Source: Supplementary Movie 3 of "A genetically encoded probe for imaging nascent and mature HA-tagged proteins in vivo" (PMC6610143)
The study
The authors engineer a genetically encoded single-chain antibody fragment (the HA frankenbody, FB) meant to bind the short HA epitope inside living cells, and test it on HA-tagged proteins in several cell types and in zebrafish embryos.

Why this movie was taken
It is part of the test of the probe for imaging translation of single mRNAs. A living human U2OS cell was bead-loaded a few hours earlier with plasmids for FB-GFP and a reporter, smHA-KDM5B-MS2, plus purified MCP-HaloTag protein stained with JF646. The reporter encodes a tag of 10 HA epitopes at the N-terminus of the nuclear protein KDM5B; its mRNA carries 24 MS2 stem loops in the 3' UTR. Green is FB-GFP, both free and bound to HA epitopes; magenta is MCP-HaloTag-JF646, which binds the stem loops and so marks reporter mRNA. No drug is added. Single merged panel; 13 planes 0.5 µm apart per time point, one time point every 10 s, 60 frames, 0 to 9 min 50 s by the printed clock. Field 66.56 µm wide; scale bar 10 µm.

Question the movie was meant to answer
Where are the green and magenta signals in the cell, how do they move, and what relation, if any, is there between them over time?

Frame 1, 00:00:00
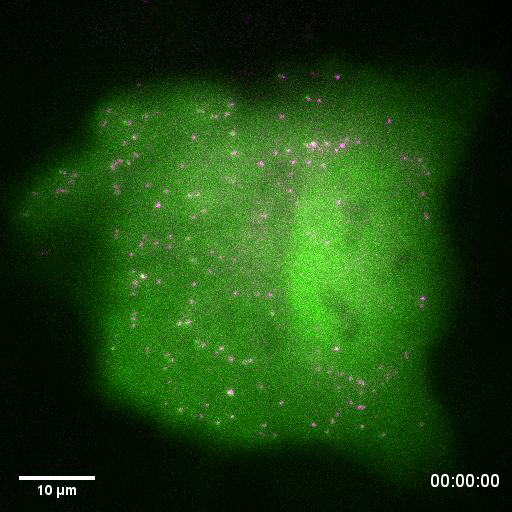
The reporter mRNAs in this U2OS cell are already out in the cytoplasm, and many appear to be in the middle of being translated. Each mRNA carries MS2 stem loops that MCP-HaloTag coats, so it appears as a point. When ribosomes translate it, the ten HA epitopes emerge first, because they sit at the N-terminus, and FB-GFP can bind them while the rest of KDM5B is still being made. Several ribosomes on one mRNA would gather enough FB-GFP to stand out over the free probe. Finished protein should release from the mRNA and enter the nucleus.

About 150 mRNA points are scattered through the cytoplasm, out into the protrusion and close around the nucleus. Nearly half carry clear FB-GFP, strongly in a few, as expected of polysomes; others show almost only MCP and may be silent or carry too few nascent chains to detect. FB-GFP also fills the cytoplasm diffusely and is brightest over a region with few mRNAs and darker patches, probably the nucleus with its nucleoli. That would fit import of tagged KDM5B, although free probe and cell thickness could contribute.

The overlap is already far more than chance, which would put clear FB-GFP on only a few in a hundred points. One frame cannot show whether the association lasts; the test is whether the paired signals travel together.

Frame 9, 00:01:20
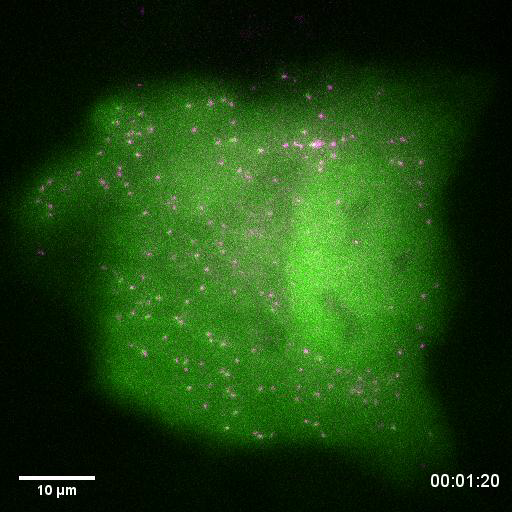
The reporter mRNAs are moving through the cytoplasm, and many still carry FB-GFP as they go. The points have rearranged across the cell within 80 s, and most are already displaced after 10 s, while the cell outline and the nucleus barely change. Most individual mRNAs cannot be followed at this interval, but about a quarter, beyond chance, are still within half a micrometre of their place 10 s later. These slow ones tend to keep their own ratio of FB-GFP to MCP from one view to the next, far more than neighbouring mRNAs resemble each other. This favours FB-GFP riding on nascent chains held to the mRNA by ribosomes. The two labels sit about 0.1 µm apart in the same direction in most pairs, so channel alignment rather than movement explains most of that offset.

The movement shows no common direction, which suits mostly diffusive polysomes, although brief transport along microtubules could be missed. A crowd of mRNAs at one edge of the nucleus persists while its arrangement changes, so it is probably a region where mRNAs accumulate or are slowed rather than a fixed aggregate.

The nuclear FB-GFP and its dark patches stay stable, supporting the nucleus-and-nucleoli reading; no further import is detectable.

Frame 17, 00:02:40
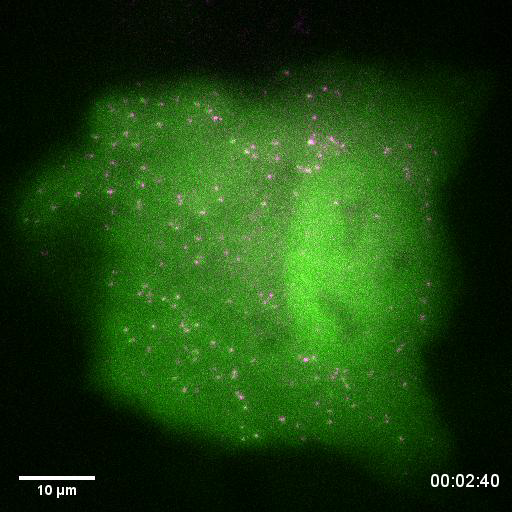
The reporter mRNAs keep diffusing with FB-GFP attached, and the population looks close to a translational steady state. Most points take new positions within 10 s, yet a similar mix of double-labelled and mostly MCP-only mRNAs is present throughout. In other work human ribosomes add a few to about ten amino acids per second, so a chain of this length should stay on its mRNA for several minutes. Persistent labelling is therefore expected, even as individual ribosomes start and finish.

Mobility is not uniform. A small group of mRNAs beside the nucleus stays within about a micrometre or two for most of the 80 s, while neighbours disperse. They are probably confined, perhaps by perinuclear ER or cytoskeleton, though replacement by others cannot be excluded.

In the crowd at the nuclear edge, the MCP-rich row breaks into separate points that repeatedly regroup, supporting loose crowding over a stable granule. Nuclear FB-GFP shows no clear gain.

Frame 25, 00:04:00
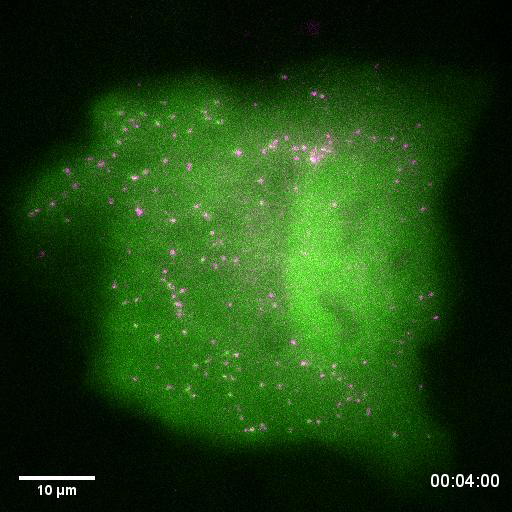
The reporter mRNAs continue to carry FB-GFP as they rearrange, so translation appears steady, but the cytoplasm is constraining some of them. Left of the nucleus, several double-labelled mRNAs gather into a short file that lasts about 40 s while its members shift. They may be sharing a cytoskeletal track or a narrow channel between organelles; chance alignment is still possible, and no directed run along the file is clear.

At the nuclear edge, the crowd tightens into a bright patch carrying both MCP and FB-GFP, and it holds its place from about 03:20. Crowding there is therefore less fleeting than I suggested, although neighbours keep rearranging, and closely packed polysomes would explain it without a granule.

A point over the nucleus barely moves throughout, unlike most cytoplasmic mRNAs. It could be a transcription site or an mRNA held at the nuclear surface; the bright FB-GFP there prevents judging its translation. Nuclear FB-GFP shows no clear change.

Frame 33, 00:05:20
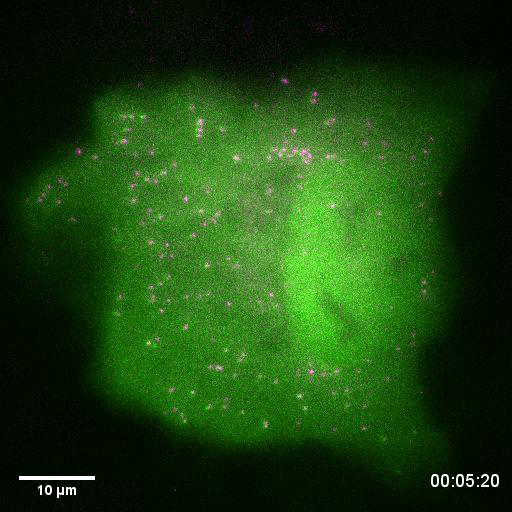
The reporter mRNAs keep their FB-GFP while rearranging, so translation still looks steady. The file left of the nucleus breaks up by about 04:30. Other short rows, differently oriented, appear elsewhere, including a double-labelled one in the upper-left cytoplasm at 05:20, so no single lasting track is indicated. I should qualify my earlier reading: if the focal planes were merged by projection, one polysome moving during the stack could appear as several points, making some files, and my mRNA count, partly artefactual.

The nuclear-edge crowd scatters, tightens again near 05:10 and then opens into a row. That weakens my case for a fixed patch and favours mobile polysomes kept nearby, perhaps by organelles.

Not every mRNA roams. One left of the nucleus holds its place within about a micrometre, as does the point over the nucleus; both are probably tethered or trapped. Nuclear FB-GFP shows no clear gain.

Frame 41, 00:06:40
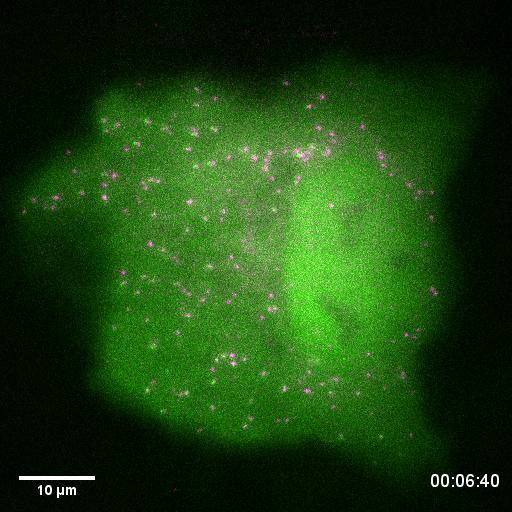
Translation still looks steady: FB-GFP accompanies many reporter mRNAs in every new arrangement. What becomes clearer is that a minority of points are confined. In the cytoplasm just left of the nucleus, one MCP point close to the nuclear edge has kept the same place to within about 0.1 µm since 00:00, with no detectable FB-GFP of its own, while most surrounding points rearrange within 10 s. It may be an mRNA held firmly and not being translated, but a point this still could also be MCP stuck to the glass. A few others nearby stay within about a micrometre. The one I noted earlier wanders perhaps two micrometres at most and carries FB-GFP in most views, so the two signals seem to stay together on one molecule. KDM5B has no need of ER targeting, so such slow, double-labelled mRNAs are probably trapped among organelles or cytoskeleton rather than docked through their nascent chains.

The nuclear-edge crowd tightens, opens and spreads again without dispersing, as loosely confined polysomes would. At 06:40 other mRNAs trace the opposite upper margin of the nucleus, consistent with exclusion of cytoplasmic mRNA from its interior. Nuclear FB-GFP shows no clear gain.

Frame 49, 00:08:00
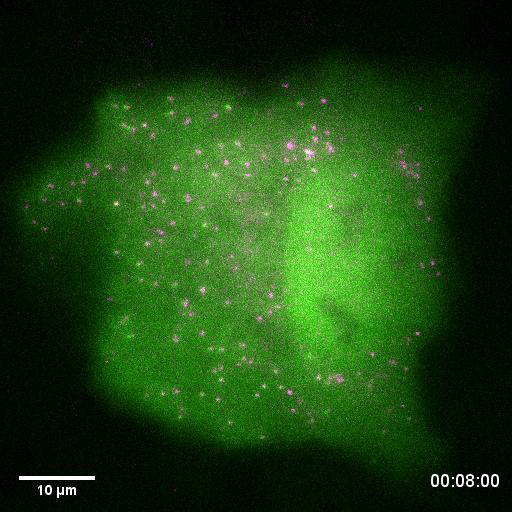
Confinement of a minority of reporter mRNAs is now clearly long-lived, while translation across the cell still looks steady. The point beside the nuclear edge that I singled out last time again holds its place, making eight minutes in one spot. The nucleus beside it has meanwhile crept by a few tenths of a micrometre, so this point is probably not fixed to the nuclear envelope. The point over the nucleus behaves differently: it is still over this interval but has shifted by almost a micrometre since the start, in step with the nucleolus next to it, so it is carried by the nucleus. A third, at the cell's upper margin, stays within about half a micrometre here and looks mostly MCP, though weak FB-GFP cannot be excluded against this dark edge. It is probably caught in the cortical actin or by an adhesion, though I am guessing.

The mobile majority keeps FB-GFP while it rearranges. A row of mRNAs at the base of the protrusion at 07:10 is gone by 07:20, and a close pair near the nucleus separates similarly, so these look like brief encounters or scan artefacts rather than stable complexes. The nuclear-edge crowd packs tightly at 07:30, then loosens, again without dispersing. Nuclear FB-GFP shows no clear gain.

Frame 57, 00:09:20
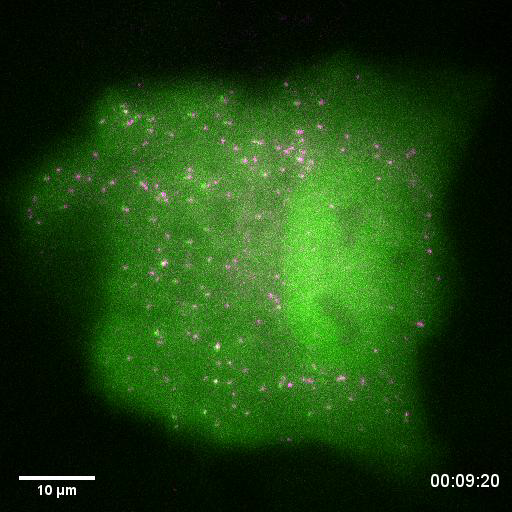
Nine minutes in, many reporter mRNAs still carry FB-GFP in each new arrangement. In other work a similar KDM5B reporter was elongated at about ten residues per second (PMC6816579), so a ribosome would need about three minutes for this roughly 1,900-residue chain, or about ten at the slowest published rates. New ribosomes are therefore probably loading as older ones finish. Stalled ribosomes could also keep the label, and without an inhibitor the movie cannot exclude them.

The held points remain held. The one by the nuclear edge has kept its place since the start, over nine minutes, and the points over the nucleus and at the upper margin are also still there. Right beside it, a point carrying FB-GFP shifts only about a micrometre over the 80 s, as if its surroundings, rather than free diffusion, set its pace.

The nuclear-edge crowd packs into an MCP-rich patch at 08:50, forms a chain by 09:10 and spreads by 09:20, again consistent with loosely confined mRNAs. Others now line the lower nuclear margin. Nuclear FB-GFP shows no clear gain.

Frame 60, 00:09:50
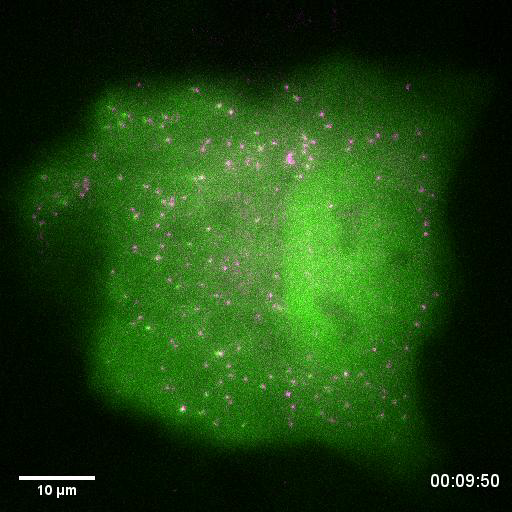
The reporter mRNAs end the movie as they have behaved throughout: most rearrange within 10 s, many keep FB-GFP, and a few stay held. The recurring double labelling across sixty time points is best explained by FB-GFP bound to nascent HA-tagged chains on polysomes. Nothing here releases those chains, but in the study's companion movie of another U2OS cell puromycin strips almost all FB-GFP points within about 90 s while MCP points remain.

The point by the nuclear edge has not moved in the whole movie. The point over the nucleus has shifted by just over a micrometre in total, together with the nucleolus beside it, so it is probably in or on the nucleus. The one at the upper margin is still there but has wandered by one to two micrometres over the movie. A pair just left of the nucleus also keeps its spacing, each member staying within about a micrometre for 30 s, while a closely packed group farther out appears at 09:40 and is gone by 09:50. Local trapping and brief encounters, or scan artefacts, thus coexist in one cytoplasm.

The nuclear-edge crowd condenses again into an MCP-rich patch at 09:50. The ratio of nuclear to cytoplasmic FB-GFP ends within about 1% of where it began, so import of finished KDM5B is inferred from its location, not observed.

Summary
The reporter mRNA, coated by MCP-HaloTag on its stem loops, is read by ribosomes that expose the ten HA epitopes first. FB-GFP can bind these while the rest of KDM5B is still being made, so a translating mRNA should carry both labels. From 00:00 about 150 mRNA points occupy the cytoplasm, about half with clear FB-GFP and some with almost only MCP. Most take new positions within 10 s, without a common direction, and the same mix persists to 09:50, so translation looks steady. One ribosome probably needs about three minutes for this chain, going by a similar KDM5B reporter (PMC6816579), so new ribosomes probably keep loading, although stalled ones are not excluded.

Some mRNAs are confined, and a crowd at the upper nuclear edge, about twice as dense in mRNA as the cell average, packs and loosens repeatedly without dispersing. FB-GFP stays brightest over the nucleus, sparing nucleolus-like patches. Its nuclear-to-cytoplasmic ratio is unchanged to about 1%, so import of finished KDM5B is inferred, not seen.

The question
FB-GFP is diffuse in the cytoplasm, stronger over the nucleus, and concentrated in cytoplasmic points; MCP marks mRNA points that lie mostly outside the nucleus. About half of the MCP points carry clear FB-GFP in every new arrangement, against about 3% expected by chance, and nearly every FB-GFP point has MCP. Most mRNAs cannot be followed across 10 s, but about a quarter, beyond chance, remain within half a micrometre. These keep their own FB-GFP to MCP ratio (rank correlation about 0.6, against 0.1 between neighbours), and the correlation fades over minutes. This fits FB-GFP bound to nascent chains that move with their mRNA. The movie answers location and recurring association clearly, and shared movement for the slow mRNAs only. It does not itself prove translation, since no inhibitor releases the chains; in the study's companion movie puromycin does so within about 90 s. It does not show individual mRNAs switching on or off.

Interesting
1. One MCP point beside the nucleus keeps its place to about 0.1 µm for the whole movie, without detectable FB-GFP, while the nucleus creeps past it. It may be a tethered, silent mRNA, or MCP stuck to the glass; I am sure of the immobility, not of its identity. The point at the upper margin, by contrast, wanders one to two micrometres. Faster tracking with actin, microtubule or ER markers, then depolymerising drugs, and FISH for the reporter would test this.

2. The point over the nucleus shifts by just over a micrometre, in step with the adjacent nucleolus, so it is probably in or on the nucleus. It may be a transcription site or an mRNA on the envelope; confidence in the choice is low. A nuclear-envelope marker, plasmid-DNA FISH and transcription inhibition would separate these.

3. The upper nuclear-edge crowd often looks MCP-rich, notably at 09:50, and FB-GFP relative to MCP is about a fifth lower there than elsewhere. mRNAs there might be less translated, but uneven probe background makes this tentative, and some other parts of the cell margin are also low. Per-mRNA FB-GFP intensity by location, P-body and stress-granule markers, and puromycin would test it.

